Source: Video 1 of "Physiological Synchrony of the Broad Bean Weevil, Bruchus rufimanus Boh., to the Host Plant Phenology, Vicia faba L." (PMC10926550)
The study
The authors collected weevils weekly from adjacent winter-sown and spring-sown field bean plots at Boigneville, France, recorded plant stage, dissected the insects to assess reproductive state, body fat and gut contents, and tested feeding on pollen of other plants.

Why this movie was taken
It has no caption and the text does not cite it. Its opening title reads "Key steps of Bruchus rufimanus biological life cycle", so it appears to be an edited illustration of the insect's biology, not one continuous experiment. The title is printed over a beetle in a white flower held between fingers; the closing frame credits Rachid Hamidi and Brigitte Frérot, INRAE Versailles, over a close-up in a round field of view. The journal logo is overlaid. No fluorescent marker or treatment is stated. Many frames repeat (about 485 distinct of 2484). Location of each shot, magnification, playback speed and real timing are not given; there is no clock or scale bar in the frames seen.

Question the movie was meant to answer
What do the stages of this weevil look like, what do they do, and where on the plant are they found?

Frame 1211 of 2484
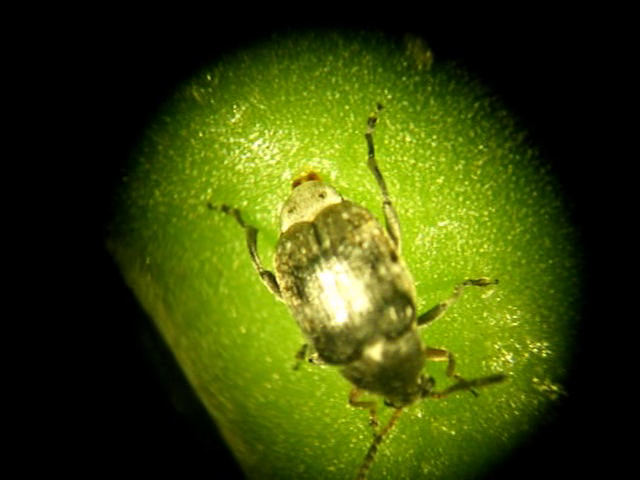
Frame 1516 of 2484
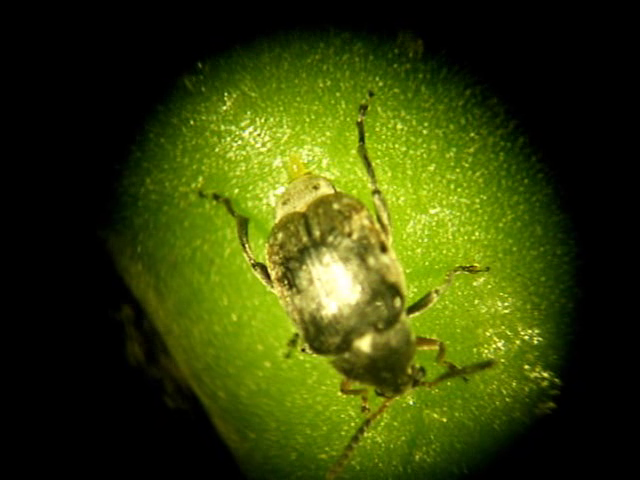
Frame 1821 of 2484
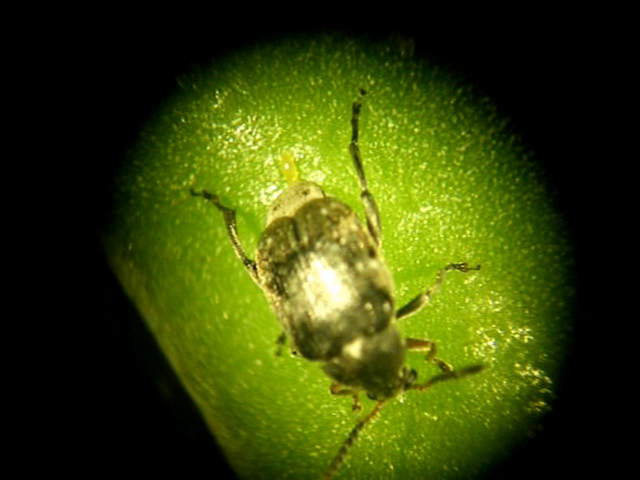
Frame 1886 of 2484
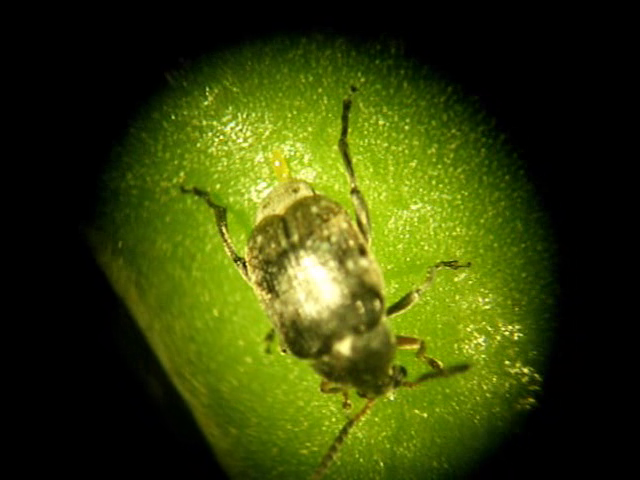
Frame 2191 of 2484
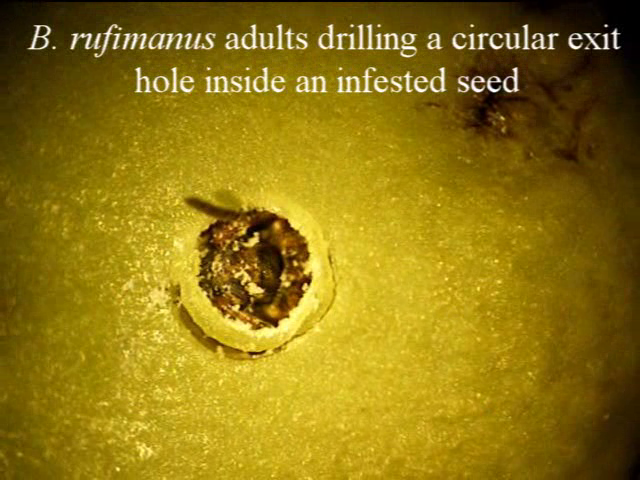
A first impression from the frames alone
A second weevil examines a laying female and her emerging egg, and she does not break off laying. Seen: a second weevil comes over the pod edge, reaches an antenna toward the egg and abdomen tip, leans over the end of her abdomen with head, antennae and forelegs on her wing covers, then crosses behind her, its legs trailing over the egg. She keeps all footholds and the egg is not dislodged. Established: beetle antennae read surface chemicals by contact, and some seed beetles respond to eggs already on a host. Inference: the visitor may be a male checking whether she will mate, or a female checking whether the site is taken. The background does not mention contact between adults during laying. Against a special meaning: it may simply be walking over an obstacle on a crowded pod.

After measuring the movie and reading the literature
Visiting weevils touch a laying female, who stays
In one filmed egg-laying, another weevil twice comes up to the female and rests antenna and forelegs over her rear end, and both times she stays put and the egg is safely laid, much as seed beetles are known to feel one another when they meet.

A female broad bean weevil stands on a green pod and slowly draws forward, leaving a yellow egg on its surface. The first reader saw a second weevil examine her and her egg without putting her off. What decides its meaning, sexed visitors and an inert object for comparison, cannot be tested in this movie. What follows rests on one female, one egg and two visits.

The visit is real. The second weevil reaches her rear by frame 1626, leans over her with head, antenna and foreleg over the wing covers at 1636-1656, then passes behind her. One foot stands on her last abdominal plate and a leg passes across the egg. Examination of the egg is weaker: at 1616 the antenna ends short of it, and at 1626 it overlies egg and plate in a flat image, so touch is not resolved.

A similar visit occurs earlier, at 921-1070, before the egg is clearly exposed. The antenna then lies in turn on her rear plate margin and wing cover, and a foreleg reaches her egg-laying tip. So an exposed egg was not needed for the visitor to stop at her.

She stayed both times. Registered to pod marks, her front body moved at most 0.40 px per step in the second visit and 2 px, at whole-pixel precision, in the first, while her later departure exceeded 65 px. The egg held its place to about 1 px and later showed more length. Whether laying went on during the contact is undecided: her creep of 0.59 px sits at the 43rd percentile of 116 windows outside the visit, so neither a pause nor progress is shown. Her left hind shank shifted afterwards, foot planted, at about the time another object passed near her head.

Against a special meaning, a dark weevil-like shape also lingers about 200 frames beyond the pod edge, away from her. Slowing near the female is therefore weak evidence of interest in her.

The source paper describes mating in flowers and laying on pods but, in the passages and figures I opened, not this contact. In a related seed beetle, searching males tap the backs of conspecifics and are put off by a signal on mated females. Routine contact between adults is the likeliest reading (inference). The visitor may be of either sex: males were still collected at pod stage, though another paper says they leave after flowering. Mate checking, site checking and mere passage remain unseparated. This is a small, probably ordinary encounter, new only as a case for this species.

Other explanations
1. Walking or resting on a crowded pod with the female merely in the way, about 30%. For: it arrives from the edge, crosses and leaves; lingering happens away from her too. Against: in visit 1 the antenna changes place on her rear over 956-991 and the foreleg reaches her tip; slowing from about 70 to 1-14 px per step in visit 2.

2. A female checking whether the site is taken, about 10%. For: Callosobruchus and Acanthoscelides females avoid occupied hosts. Against: visit 1 precedes a clearly exposed egg, and antennal contact with the egg is resolved in 0 of 2 visits.

3. Other, including a fight for the site, about 5%: no pushing displaced her.

Editing artefact: rejected; female and pod register continuously through visit 2.

Why she stays (inference only): the egg is partly out and held to the pod, or she tolerates or ignores contact. Not separable.

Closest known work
Nearest: PMC10953445 (opened, passages). Same: Acanthoscelides obtectus males tap the backs of conspecifics when searching; mated females carry an anti-aphrodisiac; occupied hosts are marked. Differs: another genus; no visit to a female with an egg emerging in the passages read. Left as new: only that this species shows such contact during one egg-laying.

PMC4768006 (opened, passages): Callosobruchus maculatus females avoid seeds with eggs or larvae; antennae, palps and feet implicated. Differs: seed choice.

PMC12492134 (opened, passages): C. maculatus males harass females, which shake their hind legs in resistance. Differs: fitness study; no repeated shaking seen here.

PMC9961048 (opened, passages): B. rufimanus mates in flowers, males leave after flowering. Differs: trapping study.

PMC11344996 (not opened; search entry only): male harassment and laying in Gonipterus.

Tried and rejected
Reduced laying during the visit: with longer windows starting at 1611 her 0.65 px looked low beside windows at 1380-1680 (median 0.80), but those overlapped the visit; among 50 windows outside it 62% were as low or lower (median 0.54), so there is no evidence of a pause. Egg area by colour: flat at about 500-650 px and contaminated by glare and by the visitor; an earlier looser mask merged egg and abdominal plate. Automatic visitor tracking outside the dwell failed (correlation 0.45-0.7). Left hind leg shift as a response to the visitor: confounded by the object at 1696-1701. Sexing the visitor by the Figure 1 leg: not resolvable in these frames. Visitor slowing as a specific response to the female: weakened by the lingering shape at the pod edge.

